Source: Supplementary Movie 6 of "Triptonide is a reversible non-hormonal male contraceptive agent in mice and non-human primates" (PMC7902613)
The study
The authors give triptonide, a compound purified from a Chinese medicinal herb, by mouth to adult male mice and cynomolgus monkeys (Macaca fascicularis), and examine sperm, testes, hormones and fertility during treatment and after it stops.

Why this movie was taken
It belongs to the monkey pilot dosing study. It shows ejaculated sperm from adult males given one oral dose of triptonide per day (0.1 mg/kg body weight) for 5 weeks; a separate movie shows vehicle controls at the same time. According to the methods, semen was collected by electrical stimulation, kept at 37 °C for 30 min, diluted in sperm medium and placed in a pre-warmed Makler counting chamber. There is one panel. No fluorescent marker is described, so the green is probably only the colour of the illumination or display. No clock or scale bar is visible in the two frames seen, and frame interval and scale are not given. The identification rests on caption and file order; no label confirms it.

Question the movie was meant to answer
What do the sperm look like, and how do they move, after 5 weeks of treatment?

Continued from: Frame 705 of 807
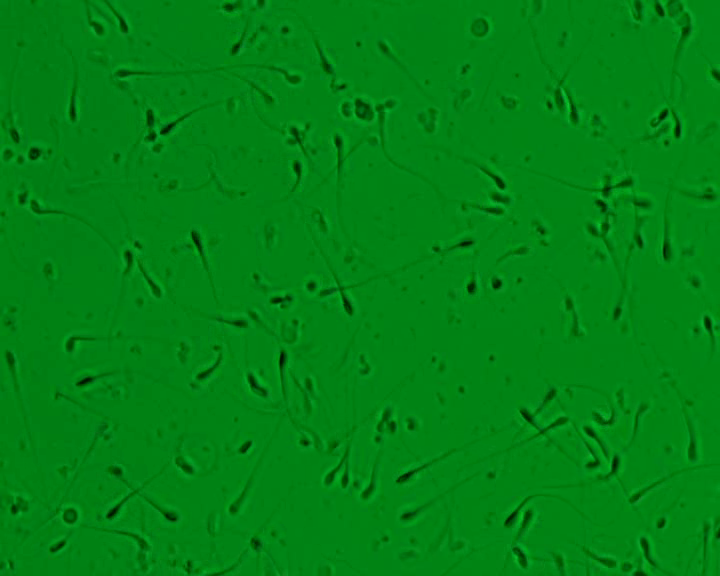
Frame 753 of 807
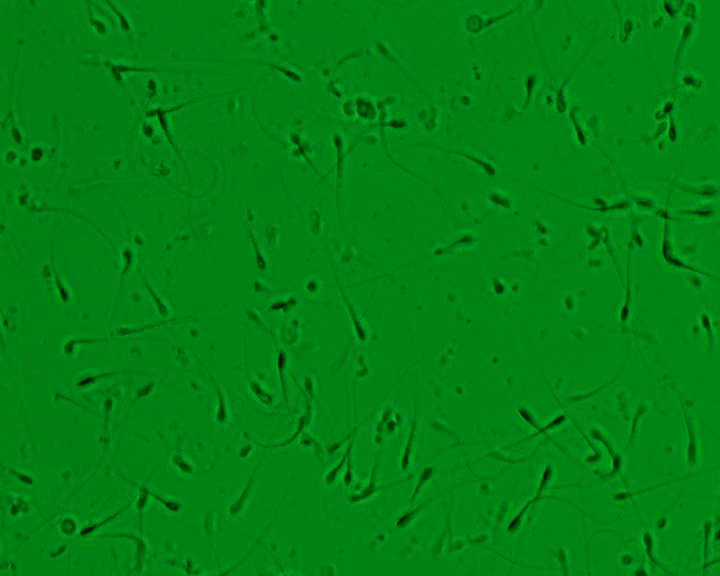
Flagella here sustain steady propulsion over a wide range of speeds. A left-pointing sperm leaves the X left of centre and covers a dozen or more head lengths at a fairly even pace, ending beside the tail of the lower angle-headed cell. This confirms that the X was a brief crossing. The head-down sperm it crossed gains only about two head lengths, so its axoneme still works but thrust stays weak or drag high.

Between them and the upper compact cells, the straight, head-up sperm that had formed part of the false ring bends, straightens again and climbs about seven head lengths until its head meets a stationary sperm, making a false forked cell. Nearby, a straight head-down sperm descends about four head lengths.

Another swimmer passes over the upper angle-headed cell without visibly displacing it. Both angle-headed cells remain bent and still, so their bent posture is stable at rest even though the lower one's neck has shown that it can yield; immotility and adhesion remain possible reasons why neither travels.

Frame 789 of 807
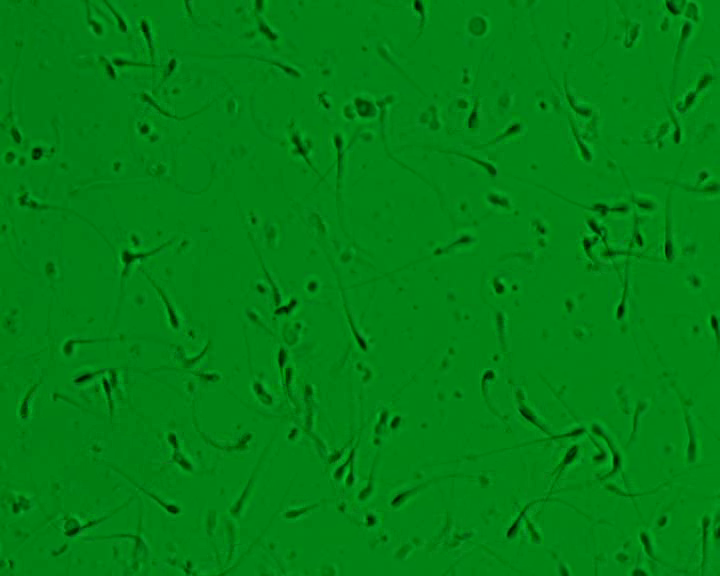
The flagella still deliver both weak and strong drive, and contact keeps building and undoing false deformities. At the right, an L-shaped profile resolves into a head-down sperm that stays and probably a left-pointing one that slides about three head lengths away, so the corner was a crossing rather than a broken neck. The forked pair near the upper compact cells also separates, while a new arrival right of the upper angle-headed cell makes another false fork.

Left of centre, a different head-down sperm gains two head lengths while its tail changes curvature. It then arcs until its head reaches a stationary compact cell, fitting a beat that steers more than it propels. Above it, probably one faster sperm straightens from a strong curve while descending about three head lengths past a nearly stationary neighbour, and a slower one creeps down to a compact pair.

Both angle-headed cells remain bent and still, and neither shows a beat that would move it.

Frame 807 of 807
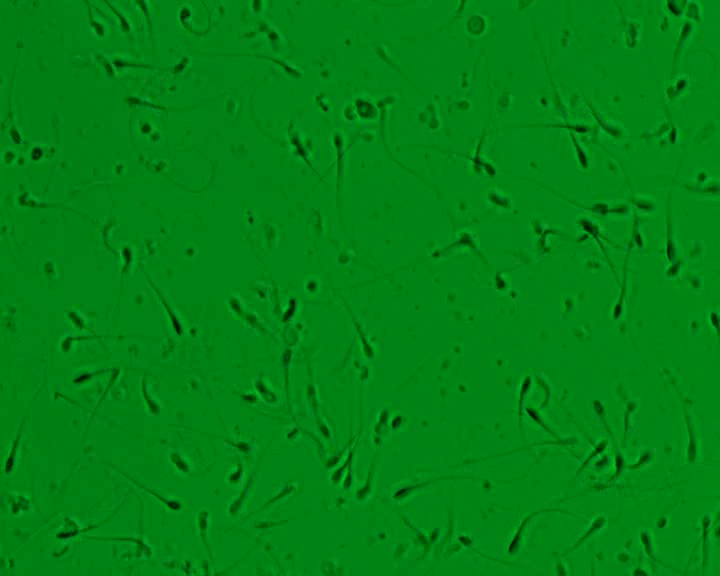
Some axonemes still generate steady thrust in the last frames, and collisions still produce shapes that mimic defects. Right of centre, a head-up sperm climbs about five head lengths, passes a stationary dark body and probably ends with its head against a resting sperm, making a false V. In the lower-right cluster, another creeps about two head lengths, then stalls beside a curled cell. A stationary body or a neighbour can therefore hold up weak drive. The false fork right of the upper angle-headed cell also resolves, leaving one straight, stationary sperm.

Both angle-headed cells end bent and near where they started, but neither stayed bent all along. The upper one began with its head in line with its tail, and the lower one's head once swung into line and fell back. Necks that yield and rest bent fit better than rigid kinks, with immotility or adhesion still possible reasons for their stillness. In this field, five weeks of dosing left sperm output and some forward motility, alongside many non-travelling cells. In the vehicle movie from the same time few sperm hold still, so reduced motility probably follows treatment, though this is one field per group.

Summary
A sperm swims when axonemal dyneins, supplied with ATP, bend the flagellum and a rigid neck transmits the thrust to the head. Spermatids build that architecture late in the testis, and epididymal passage matures motility. In this field, about half of the sperm heads stayed put for long stretches while a changing minority swam. Slow cells crept about one head length every 16 frames; one left-pointing sperm kept this up from about frame 400 to 705, and the lower member of the crossed group crept from frame 91 to 397. Faster ones covered about ten head lengths within 40 to 50 frames (167–207, 465–501 and 705–753), several times the slow pace. Some wasted much of the beat in side-to-side swinging (frame 431), turned, or stalled against neighbours. Many apparent deformities were brief bends or crossings. The two angle-headed sperm at the left were not bent throughout: the lower one's head swung into line at about frame 25–29 and fell back, and the upper one started straight and was tilted by about frame 207. No clock is visible, so true speeds are unknown.

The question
After five weeks, sperm are still ejaculated in numbers, most with recognisable heads and long tails. Some swim forward (frames 207, 345–397, 501 and 753), but many do not travel. Comparison movies suggest this is a decline: over 120 frames, fewer than a tenth of detected heads hold position in the 5-week vehicle movie, about half do here, and nearly all do in the 8-week triptonide movie. That fits a review stating that 4–6 weeks of dosing are needed before semen quality falls (PMC11117788). The comparison rests on one field each, with unknown dilution and frame timing and heavy compression in the vehicle movie, so it is not a motility percentage. A few bent heads, curved tails, rounded bodies and clumps persist, but many other bends and V shapes resolve, so a still image would overstate malformation.

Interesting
First, the lower angle-headed neck behaves like a soft hinge: after a swimmer crossed it, the bend fell from about 60° to 20°, then returned to about 50°, yet later contacts left it bent. A weakened head–tail junction could do this, and would waste thrust. The movement is fairly certain, a triptonide cause is not; test with micropipette deflection and electron microscopy of necks in treated and vehicle sperm.

Second, a sperm toward the lower right keeps the same strongly curved tail from frame 1 to 807 without travelling. A rigid axonemal or midpiece defect could do this, as could death or adhesion. Persistence is fairly certain, cause is not; test with viability dye, non-stick chambers and ATP reactivation of demembranated sperm.

Third, the motile cells span creeping to rapid progress, between a vehicle sample that mostly moves and an 8-week sample that hardly does. Spermatids exposed at different stages might keep different function, so the mixture could mark a changeover, though normal ejaculates also vary and glass drag contributes. Moderate confidence in the spread, low in the cause; test with calibrated tracking through weekly samples from the same males.

